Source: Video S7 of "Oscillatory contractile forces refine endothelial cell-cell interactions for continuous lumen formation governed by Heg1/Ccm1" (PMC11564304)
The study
The authors film endothelial cells in living, anaesthetised zebrafish embryos as neighbouring sprouts join to form the dorsal longitudinal anastomotic vessel (DLAV). They test what the cerebral cavernous malformation-related genes heg1 and krit1, and actomyosin, do at the contacts between these cells.

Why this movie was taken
It is the heg1 mutant member of a set that also includes wild-type and krit1 mutant embryos. Green is Cdh5-Venus (VE-cadherin), a live reporter of endothelial cell-cell junctions. It is a single-panel confocal time-lapse, stated to be imaged from 30 hours post-fertilisation. The printed clock runs from 00:00 to 39:52, read here as minutes:seconds, which gives about 26 s per frame over 93 frames; the clock unit is not stated. No scale bar is visible in the frames shown. The identification rests on file order and the single green channel; no label in the frames confirms the marker or genotype.

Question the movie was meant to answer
In embryos lacking functional Heg1, what shape do the endothelial junctions take during DLAV formation, and how do they and the areas they enclose change over time?

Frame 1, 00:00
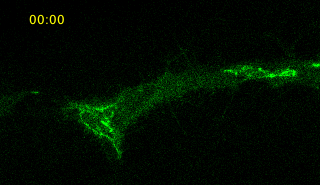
Endothelial cells are joining neighbouring sprouts into the dorsal longitudinal vessel. In zebrafish, tip cells climb between the somites, branch along the body axis above the neural tube and touch through filopodia. VE-cadherin gathers at each new contact, and the spot typically opens into a ring enclosing an apical patch that can contribute to lumen. The ring then elongates as the cells slide over one another, pulled and pushed by actin and myosin at the junction. Heg1 is a transmembrane protein that binds Krit1, and this mutant tests whether junctions keep their shape and enclosed areas without it.

Contacts here appear to be at several stages. Where one sprout reaches the dorsal side, Cdh5-Venus outlines a roughly triangular network, with short, bright segments inside it and a tail running ventrally, probably along the sprout's stalk. This is probably the older junction between tip and stalk cell, a place known to hold an apical domain before tip cells form a new one between them (PMC11550478). A broad cell process with diffuse reporter links it to a narrow, elongated junction with a jagged outline, probably the newer ring between two tip cells. On the opposite side, a small isolated streak at a neighbour's tip may be a young contact. Fine filopodia suggest the cells are still exploring. One frame cannot show whether the irregularity is due to losing Heg1.

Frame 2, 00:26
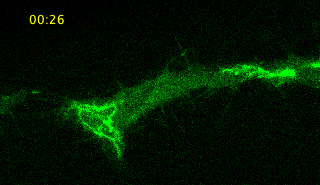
Over this one interval, the endothelial junctions keep their overall layout, and no contact clearly forms or breaks. The triangular network, its ventral tail, the elongated junction and the neighbour's isolated streak all stay in place. Cdh5-Venus looks stronger in every part of the cells at once, but the empty background outside the embryo's vessel brightens by nearly the same factor, so this is a step in detection or display rather than VE-cadherin arriving at junctions within 26 s.

The clearer signal helps define the network: its inner side now reads as a nearly continuous junction running from the dorsal corner through the bright central segments. The triangle is therefore probably a closed junctional loop, though small local clustering of VE-cadherin at that centre cannot be excluded.

The fine filopodia differ more between the frames, with a forked dorsal one now plainer, consistent with actin-driven probing that outpaces junction remodelling. Nothing yet can be attributed to losing Heg1.

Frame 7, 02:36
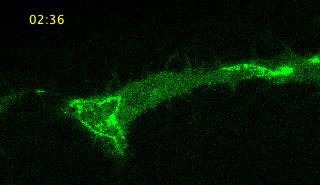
The triangular junction is remodelling within minutes: its dorsal corner nearest the broad process moves dorsally and outward, and the kinked inner side straightens into a nearly direct line to the bright central cluster. The enclosed area opens slightly, which supports the closed-loop reading. The straightening suggests rising tension or outward pulling on that corner, probably from actomyosin or protrusion at the junction, though neither is labelled. VE-cadherin stays concentrated at the cluster, while the ventral tail becomes more diffuse, through local rearrangement or tilt out of focus.

The neighbour's small VE-cadherin streak advances steadily toward the triangle, consistent with a contact being carried along as the sprouts close in; no fusion is seen. The elongated junction keeps its bright end, but its jagged, double outline becomes a smoother dorsal strand with a fainter ventral side, perhaps a narrowing ring or a focal change. Filopodia continue to reshape. Without the wild type, none of this can be assigned to losing Heg1.

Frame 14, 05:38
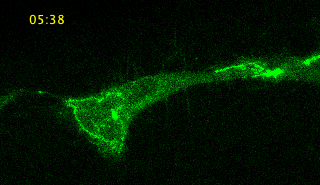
The triangular junction is expanding and rounding rather than shrinking. Its ventral side bows outward and its ventral corner moves down the stalk, so the enclosed area nearly doubles within three minutes, as expected if the overlap between the two cells spreads. The corner facing the neighbour also advances. Meanwhile the inner side loosens: VE-cadherin fades between the dorsal corner and the central cluster, which shrinks to a compact, nearly isolated spot while a fainter boundary persists along the stalk margin. The cluster is probably being dispersed or left behind as the junction is rerouted, though tilt out of focus could also break the line. The dorsal side keeps a kink, so tension there is probably uneven.

The neighbour's contact barely moves and contracts to a dot, now joined to the triangle by a faint process; the gap narrows mainly from the triangle's side. The elongated junction shifts toward the triangle and lengthens a strand in that direction. Its double outline reappears near the bright end, arguing against a steadily narrowing ring. Long filopodia still probe on both sides.

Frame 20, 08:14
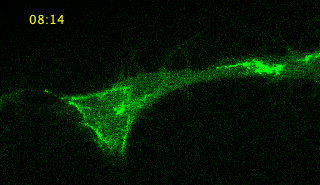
The triangular junction stops rounding and is drawn taut. The side facing away from the broad process loses its outward bow within about a minute, then buckles inward at a notch that persists to the end. The dorsal side's kink smooths, and the stalk-side border becomes a straight, continuous line of VE-cadherin. This mix suggests local differences in tension, probably from actomyosin, rather than uniform expansion. Both long sides now run into the stalk without clearly meeting, so the ventral closure seen earlier may have moved down or out of focus; the closed-loop reading is weaker.

The central VE-cadherin cluster was not simply dispersing, as I suggested: it persists, spreading obliquely toward the broad process, with a faint boundary still linking it to the dorsal corner.

The neighbour's contact now advances while the triangle's tip extends to meet it, narrowing the gap from both sides without visible fusion. In the elongated junction, the double outline again condenses into a thick cluster, consistent with fluctuating folding or focus rather than steady ring opening.

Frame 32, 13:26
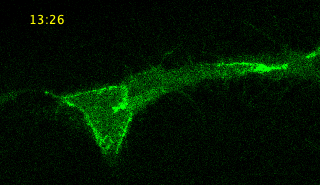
The triangular junction is being pulled straight while its inner boundary is rebuilt, and a strand of VE-cadherin now bridges the gap to the neighbour. From about 09:06 a thin, continuous reporter-positive thread runs from the beak to the neighbour's contact, far stronger than the faint process before it. The contact advances slightly and then holds, while the beak extends, so the gap falls by about a quarter. This is probably two protrusions adhering along their length, the closest these sprouts have come to joining, although no open junctional ring appears between them.

VE-cadherin refills the faint stretch between the dorsal corner and the central cluster within a few minutes, so this link had dimmed rather than been lost. A small gap to the stalk-side border remains. The notch facing the neighbour shifts dorsally and smooths into a concave bend. The sides beyond it converge into the beak, and those below straighten and draw closer toward the stalk. The enclosed area does not clearly shrink, because the loop also widens dorsally; uneven junctional tension could reshape it this way.

The elongated junction's thick, jagged cluster thins into a smoother strand, so folds are being stretched out or a ring is collapsing; focus could mimic either. Filopodia turn over, and the long dorsal one shortens. None of this can yet be assigned to losing Heg1.

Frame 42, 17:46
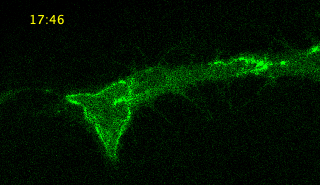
The triangular junction is buckling at its flank while closing elsewhere. Its dorsal side, taut at first, sags inward over the last two minutes or so; with the existing bend opposite, this pinches the beak into a narrow neck. The beak's tip pulls back slightly, and its VE-cadherin thread to the neighbour, still bright at 14:18, fades to a trace by the end while the neighbour's contact starts to withdraw. The link has therefore slipped rather than matured into a fused junction. Slackening along the dorsal side, or stronger contraction at the neck, could explain the buckling, but tension is not measured.

Ventrally, the two long sides converge to a point, and the gap between the inner boundary and the stalk-side border nearly closes. This favours the closed-loop reading again, with an enclosed area that is reshaped but hardly changed in size. The central cluster persists as a thinner oblique bar.

The elongated junction roughens again: its smooth strand becomes jagged and beaded, a ventral side reappears, and its dorsoventral spread grows. Stretched-out folds or a narrowing ring therefore do not hold as a lasting trend; the outline is reopening, although focus may contribute.

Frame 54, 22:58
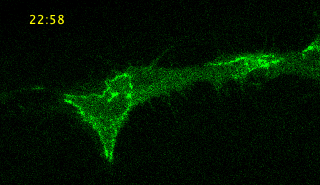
The triangular junction is folding at its dorsal end and partitioning its enclosed area. The sag in the dorsal side deepens into a sharp, overhanging step, so that VE-cadherin nearly encircles a small rounded pocket beside the dorsal corner. The central bar, at first attached to the inner boundary, then breaks: one bright piece stays in the middle and another stays on the boundary, leaving the pocket's floor open. This could be a small ring pinching off or a junction buckling under uneven actomyosin pull; a fold through depth could look similar.

The pinched neck I described does not last, because the notch facing the neighbour smooths and the beak widens at its base. Ventrally, the long sides bow inward to a narrow, nearly parallel end. The neighbour's contact retreats, widening the gap.

The elongated junction briefly shows a clear loop around 20:22, supporting a ring, then blurs into a thicker cluster. Enclosed areas here look unstable, but attributing that to Heg1 loss needs the wild type.

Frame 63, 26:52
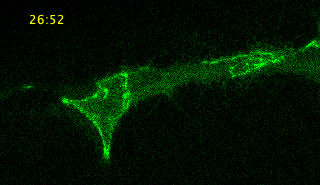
The triangular junction does not pinch off the small pocket, which weakens my pinching-ring suggestion. The pocket's floor stays open, and the isolated VE-cadherin piece drifts away from the inner boundary toward the dorsal step, where it ends as a short hook almost touching the side. It is probably a fold or a junction remnant being drawn back into the dorsal junction. The inner boundary meanwhile straightens and the dorsal corner sharpens, as if that edge were under greater tension.

The triangle's ends tighten: VE-cadherin gathers into a compact spot at the beak, and ventrally the two long sides close into nearly one line, zipping up or tilting edge-on. With its flank more concave, the enclosed area narrows below. The neighbour's contact retreats further, so the gap widens.

The elongated junction does the opposite, its thick cluster resolving into a clear loop with internal strands. This strengthens the ring reading, though focus may contribute. The long dorsal filopodium disappears.

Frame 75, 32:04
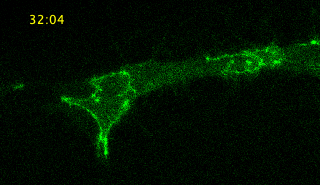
The triangular junction is closing from its ventral end upward while a second space opens in the stalk. The bright node where its long sides meet climbs dorsally after about 27:30, covering roughly a quarter of its distance to the level of the beak. Below it the single VE-cadherin line splits into two close strands, so the outline becomes a figure of eight with a narrow waist. The sides are probably zipping together or crossing at a moving point; rotation of the stalk could look similar.

The stray VE-cadherin fragment touches the dorsal step around 29:00-30:46, then comes away by 31:38 as a round spot just below it, so it is not absorbed. The overhang becomes a jagged zigzag as its dorsal end pushes toward the neighbour, so the junction is probably slack or unevenly pulled there.

The inner boundary, straight at first, bows into the broad process after about 30:20 and ends with an angular bulge, leaving a bright segment behind it. Slack is one explanation. Another is a junction-based lamellipodium, which elsewhere in the DLAV pushes out along the vessel axis and leaves a double junction (PMC6119192).

The neighbour's contact retreats further. The elongated junction blurs into beaded strands, then shows a rounder loop, and stays broad throughout. Attribution to Heg1 loss still needs the wild type.

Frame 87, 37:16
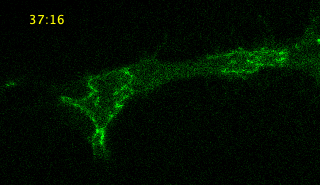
The triangular junction keeps closing from below while the stalk contact beneath it opens. The waist climbs further until about 34:00 and then nearly stops, condensing into a bright bridge of VE-cadherin that briefly shows a hollow centre around 33:48. Below it the two stalk strands lengthen and move apart, which supports two neighbouring enclosed spaces rather than one shrinking contact. Rotation of the stalk could still exaggerate the opening.

The stray fragment is now a clear VE-cadherin spot inside the area, which then stretches and dims. The dorsal step simplifies into one sharp, persistent zigzag that runs obliquely to the beak.

The inner boundary's angular bulge gives way to an inward spur from about 34:14, alongside a now more continuous, beaded stalk-side border. This doubled edge suggests slack, inward pulling or old and new junctions lying side by side, although tilt could separate two overlapping edges.

The neighbour's contact slips further away, without fusion. The elongated junction keeps its breadth: its ventral edge straightens, but that edge stays well apart from the dorsal strand, with bright spots between them. It is therefore an irregular open network rather than a flattening loop. A new filopodium rises from the broad process. Attribution to Heg1 loss remains open.

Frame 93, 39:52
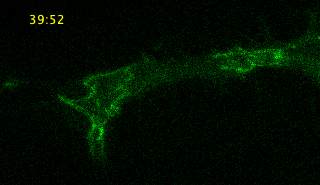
The triangular junction is pulled straight on some edges while staying folded on others. Its dorsal side becomes a cleaner, nearly straight VE-cadherin line ending in a sharper corner toward the neighbour, and the beak thins to a fine strand, as if under tension. The zigzag between them persists, so pull around the loop is still probably uneven. The stray fragment stretches and from about 38:34 seems to link to the step, but it is faint at the end. The inward spur and stalk-side border grow diffuse, at least partly because the signal is fading everywhere.

Ventrally, the bright bridge stays near its new, higher position but opens around a small hollow, and the stalk strands below it remain well apart. The division between triangle and stalk contact therefore persists, though it is looser. The elongated junction's strands regroup into a loop beside a bright end cluster. The neighbour's contact stalls without fusing.

Over 40 minutes the triangle's enclosed area roughly triples in the first 13 minutes, then shrinks by about a third as its outline folds and its waist climbs. The elongated junction gains little length but broadens about threefold after 16 minutes into an irregular loop. Whether Heg1 loss causes these shapes needs the wild-type comparison.

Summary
Endothelial sprouts build the DLAV by touching, gathering VE-cadherin at contacts and reshaping these into rings. In other work, actin and myosin drive ring elongation as cells slide over one another. Here, a triangular junction at the top of one stalk (probably tip-stalk) and an elongated junction along the same vessel (probably tip-tip) persist for 40 minutes while repeatedly changing outline. The triangle's enclosed area roughly triples by about 13:26. Its ventral end then narrows to a point (17:46), its dorsal side buckles into a step (22:58) and its flanks turn concave (26:52). After about 27:30 the waist where its sides meet climbs dorsally, and two strands separate in the stalk below, giving a figure-of-eight outline; the triangle loses about a third of its peak area. The elongated junction thins to a strand by 13:26, then broadens about threefold into an irregular loop with internal strands. The neighbour's contact is bridged to the triangle by a VE-cadherin thread from 09:06 to 14:18, then retreats without fusing. Uneven actomyosin pull may underlie the folding: in wild-type embryos myosin gathers where junctions straighten or constrict (PMC11550478). Neither tension nor myosin was imaged here.

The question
The movie answers partly. The junctions are irregular: angular, zigzag and concave-sided in the triangle, beaded or looped in the elongated contact. Straight and folded edges coexist in one junction and change within minutes. Enclosed areas do not simply fluctuate: the triangle expands, then shrinks and is divided at a waist from a stalk space, while the elongated junction opens in breadth but shows little net lengthening. In the wild-type movie of the same set, one embryo sampled every 3 min 20 s, the triangle's outline stays smoother and the tip-tip junction lengthens by about 40% in 40 minutes and more than twofold by 83 minutes. That embryo also has a bright node and paired strands in the stalk, and its tip-tip ring also collapses at times, so these features are not specific to the mutant. The difference fits poorer junction shaping and elongation without Heg1, but one embryo each, of unmatched stage and sampling, cannot prove it. Tilt, focus and a signal that fades late blur some closures.

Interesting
1. A VE-cadherin cluster leaves the inner boundary around 21:00, touches the dorsal step near 29:28 and comes away as a spot by 31:38. Persistence is fairly certain, identity is not. In rasip1 mutants, VE-cadherin clusters detach from junctions into the apical area, and Heg1 regulates Rasip1 recruitment (PMC11550478), so weakened Rasip1 at the junction is a possible cause. Imaging Rasip1 and an apical marker in heg1 mutants would test this.

2. The neighbour's contact is joined to the beak by a continuous thread for about five minutes, closest around 14:18, then withdraws to leave a wide gap. The bridge and retreat are clear; whether cells of both sprouts adhered is not. Mosaic membrane labels and longer movies, compared with siblings, could test whether it later fuses.

3. The waist climbs toward the beak between about 27:30 and 34:00 while the stalk strands below part. This may be a twisted junction whose crossing point moves, zipping of the sides, or rotation. The movement is clear, its mechanism is not. Volumetric imaging with an apical marker would separate these; junctional laser cuts and a myosin reporter would test whether tension drives it.

